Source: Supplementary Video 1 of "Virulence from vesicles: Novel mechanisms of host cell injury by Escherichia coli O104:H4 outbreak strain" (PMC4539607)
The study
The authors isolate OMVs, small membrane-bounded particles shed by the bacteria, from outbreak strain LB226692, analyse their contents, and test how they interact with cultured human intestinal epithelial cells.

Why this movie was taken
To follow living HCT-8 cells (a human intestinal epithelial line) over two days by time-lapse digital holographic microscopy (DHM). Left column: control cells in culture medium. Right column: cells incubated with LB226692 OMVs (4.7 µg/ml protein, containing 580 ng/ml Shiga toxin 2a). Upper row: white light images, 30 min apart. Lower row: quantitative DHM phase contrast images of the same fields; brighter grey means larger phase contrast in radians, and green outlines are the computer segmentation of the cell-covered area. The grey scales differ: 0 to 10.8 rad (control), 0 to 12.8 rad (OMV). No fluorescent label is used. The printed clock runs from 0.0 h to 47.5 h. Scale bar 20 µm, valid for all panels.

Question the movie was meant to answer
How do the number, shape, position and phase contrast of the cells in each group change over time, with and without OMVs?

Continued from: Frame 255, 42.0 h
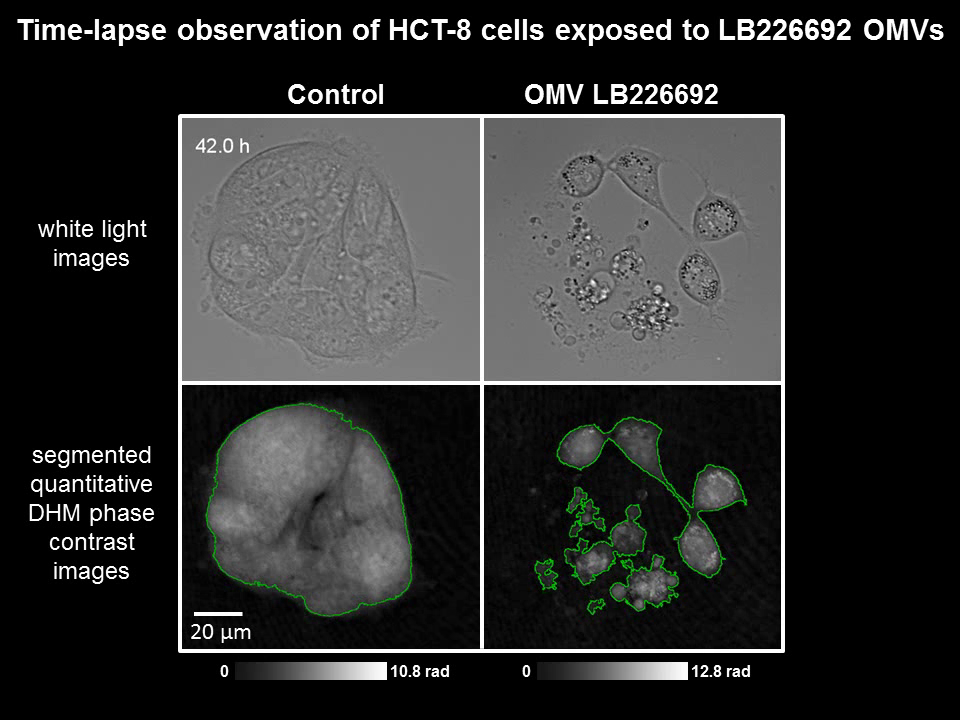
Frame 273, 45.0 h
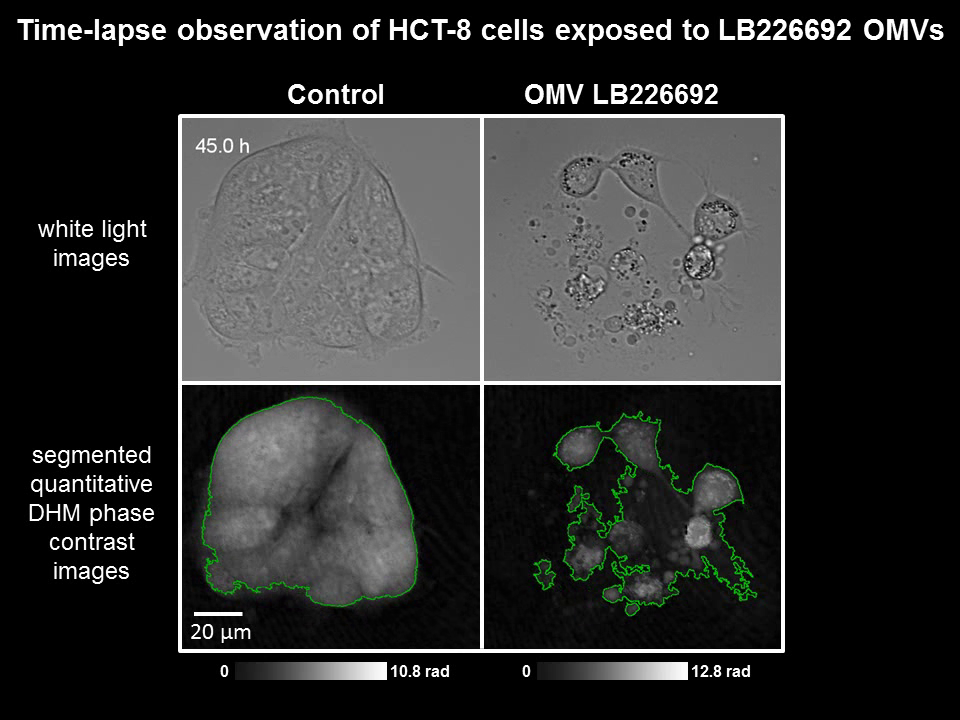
A fifth OMV-treated cell appears to die, again probably by apoptosis, leaving three attached survivors. The oval cell beside the fourth corpse keeps its outline through 44.5 h, then within half an hour collapses from roughly 17 × 24 µm to a body about 14 µm across. It is ringed by round blebs, and retraction fibres mark its former footprint. Its phase contrast jumps as its contents crowd together, which favours contractile, condensing death over lytic swelling. Its contraction by 42 h did precede death, although earlier reversals show that such rounding is not decisive. The sudden spread of the segmentation across the central gap is not regrowth: no cell body fills it.

The fourth corpse loses its bright, refractile blebs after 43.0 h and settles into a granular remnant, probably as its membranes fail. No neighbour clearly engulfs it.

The control island stays cohesive as its central thin spot becomes an oblique furrow and its lower flank thins, consistent with cells spreading and rearranging; no division is resolved.

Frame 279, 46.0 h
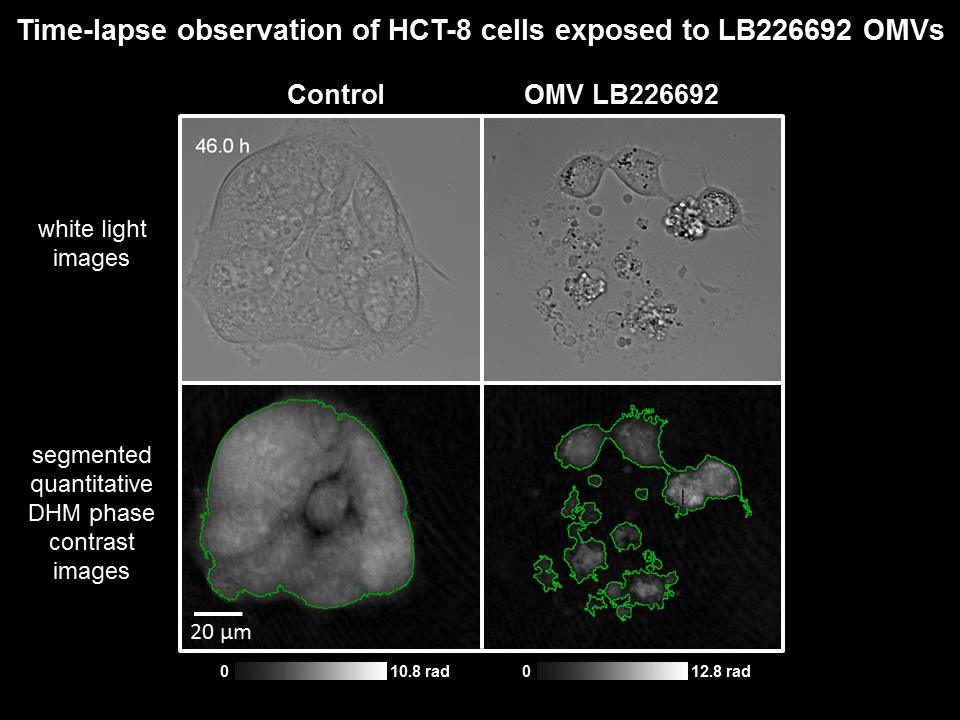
The fifth OMV-treated cell's death is now confirmed. By 45.5 h its condensed body has broken into a refractile cluster of blebs, and its phase contrast falls as the contents spread through a looser mass. The corpse also shifts nearly a cell width and comes to lie against the neighbouring survivor, leaving its old footprint. It has probably lost its last substrate anchors and been drawn along by residual cell-cell tethers. Contact alone does not show engulfment. That survivor stays rounded and granular, and the other two remain attached and joined. The central gap drops out of the segmentation again, as expected of empty substrate, and one older corpse shrinks.

In the control island, a smooth round body about 18–20 µm across appears in the thin centre between 45.5 and 46.0 h, encircled by a low-phase moat. It is probably a cell rounding up, perhaps for mitosis, or one bulging into the furrow. It shows neither refractile blebs nor condensation, and no daughters are resolved.

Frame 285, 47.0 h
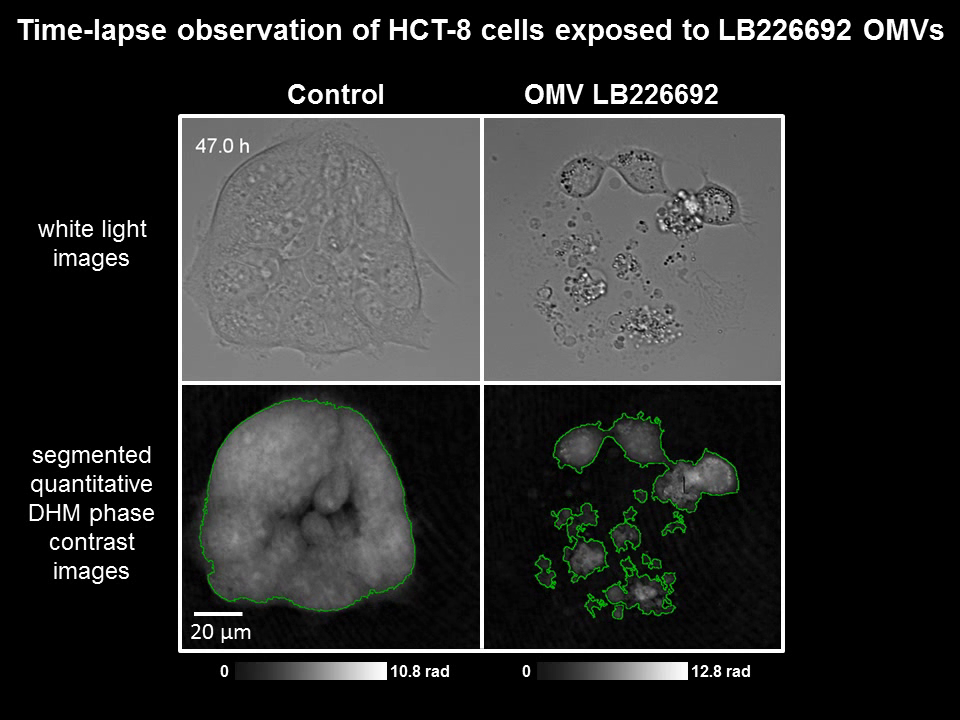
The control cell that rounded in the island's thin centre has probably divided. It stays a single sphere about 18–20 µm across through 46.5 h, when a faint high-phase bar crosses its middle, possibly the chromosome plate. By 47.0 h two compact bodies lie side by side in its place, separated by a narrow low-phase cleft. Appearing as a round cell by 46.0 h and becoming a pair an hour later fits the usual pace of human epithelial mitosis and matches the central division seen at 15.5–16.5 h: cortical tension rounds the cell, then an actomyosin ring splits it. This supports the mitotic reading of the earlier body, although chromosomes are unlabelled and a neighbour bulging into the furrow is not excluded. The daughters have not yet flattened, and the island stays cohesive around them.

The three OMV-treated survivors remain attached, without dividing. The fifth corpse loosens further against its neighbour: its phase contrast falls and small granular fragments lie apart from it by 47.0 h. It is probably breaking up without being engulfed.

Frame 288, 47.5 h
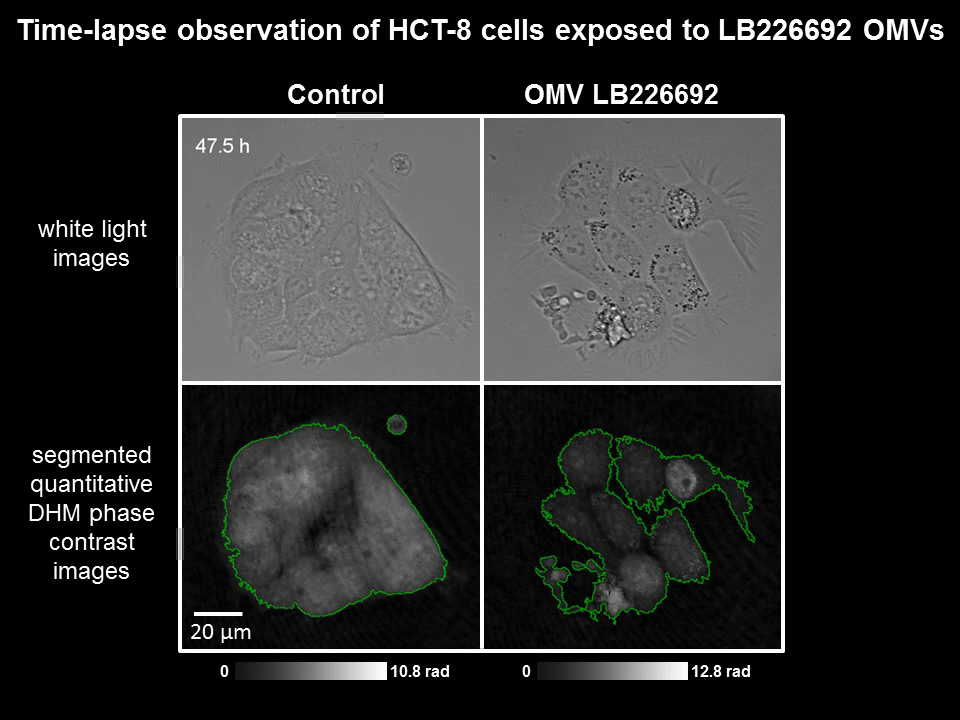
The OMV-treated cells have not recovered in this half hour: despite its printed clock, the 47.5 h picture is the 23.5 h one shown again, in both groups and in both white light and phase contrast. Seven attached cells reappear with their old neighbours. The former spindle cell is again a dense, granule-ringed body with fanned retraction fibres, and only the first corpse is present, as a refractile clump and fragment chain. Dead, fragmented cells do not reassemble, and division could not rebuild the same cells in place. In the control field, the shed body is back beside an island of its earlier shape, and the central pair from 47.0 h is absent, so whether those probable daughters flattened is unknown.

The last reliable state is therefore 47.0 h. The control island is cohesive, larger and thicker, with a burst of early divisions, one at about 16 h and probably a late one. In the OMV group, staggered, probably apoptotic deaths leave three of eight cells, with no visible division. Stx2a is a plausible cause, but without toxin-free OMVs its role remains unproven.

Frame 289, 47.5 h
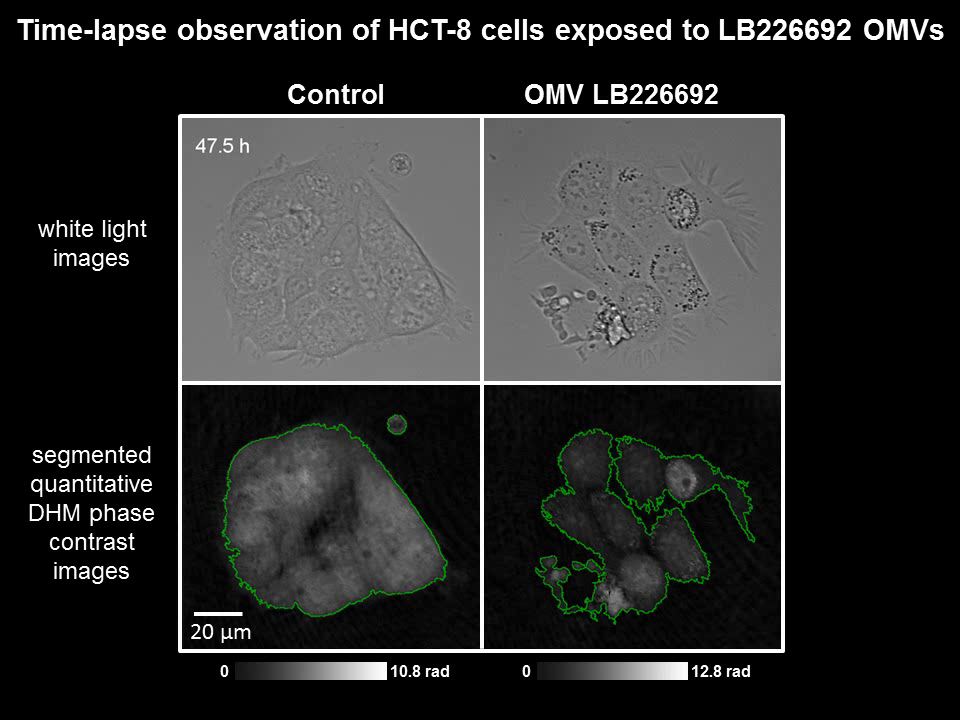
Neither culture changes here: every cell, granule, retraction fibre and corpse fragment matches the previous frame, and the clock stays at 47.5 h. Living epithelial cells would normally shift their margins and granules at least slightly in half an hour, so this is a repeated still, not a pause in the cells' activity. It adds no evidence of survival, recovery or further death.

The seven attached OMV-treated cells and single fragmented corpse are those of 23.5 h, so the endpoint remains 47.0 h: three treated survivors after staggered, probably apoptotic losses, against a cohesive control island. The repeat cannot show whether the control's probable late daughters flattened, or whether the remaining treated cells would have died.

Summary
HCT-8 cells form cohesive epithelial islands, balancing actomyosin tension against substrate adhesion and cell-cell junctions. The OMV island began with eight flat cells; the control with about ten nuclei in a thicker sheet. About five control cells probably divided by 4 h and a central one at 15.5–16.5 h; the island then stayed joined while growing, thickening and repeatedly remodelling its edges. A round cell seen by 46.0 h was a probable dividing pair at 47.0 h.

OMV-treated cells stayed attached but showed no division. Contraction began around 13–15 h and spread by 20 h, leaving retraction fibres, though several cells re-spread. Five cells then died separately, first seen blebbing or fragmented at 22.0, 28.5, 36.0, 38.5 and 45.0 h. Condensation and blebbing suggest apoptosis, but no death marker was used. Three remained attached at 47.0 h. In other work, Stx2a inactivates ribosomes (PMC8538568), and OMVs of E. coli O157 kill human cells by caspase-9 apoptosis through Stx2a and a second toxin (PMC5310930). Stx2a is a plausible cause here, alongside other OMV cargo. The 47.5 h picture repeats 23.5 h, so it shows no recovery.

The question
The movie answers partly: the contrast is clear, but it follows one small, unmatched island per group, without toxin-free OMVs. Control nuclei rise from about ten to fifteen by 4.5 h, although crowding prevents a final count. The cells stay cohesive and shift within the island, whose area grows from about 4,800 to 7,000 µm² and whose mean phase rises from about 1.5 to 3.9 rad (0.0, 46.0 h). Total phase, which tracks dry mass (PMC3894694), therefore rises about threefold. Treated cells fall from eight to three by 47.0 h, change from flat to retracted or rounded (20.0 h), and separate around gaps (36.0 h). Their phase rises as they contract and in dying cells, then falls as corpses disperse (45.0–47.0 h), so high phase means growth in one group and contraction in the other. The grey scales differ, so groups can be compared only in radians.

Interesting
Contraction is not commitment to death. The former spindle cell contracted, re-extended by 25 h and rounded again, yet survived to 47.0 h. Another rounded at 30.5 h, re-spread and died by 38.5 h; a third contracted by 15 h, flattened by 17.5 h and appeared to die only at 45.0 h. Adhesion may fail before an irreversible death step. Reversibility is fairly certain; the mechanism is a guess. Test with a live caspase-3 reporter, traction force microscopy and ROCK inhibition.

Dark granules gather at treated cells' tips from about 5 h and later line cell edges, long before any death. This could be altered lysosome or lipid-droplet transport. The redistribution is clear, but its identity and link to OMVs are uncertain, since a control cell had granules from the start. Test with LysoTracker, a lipid dye and labelled OMVs.

Treated corpses persist for hours beside survivors and disintegrate without visible engulfment, whereas a dark body between control cells disappeared by 23 h and dark granules then lay inside a neighbour. Treated neighbours may clear poorly, or their corpses may simply be larger and more isolated. Persistence is clear; control uptake and treated impairment are guesses. Test by feeding labelled apoptotic cells to treated and untreated islands.

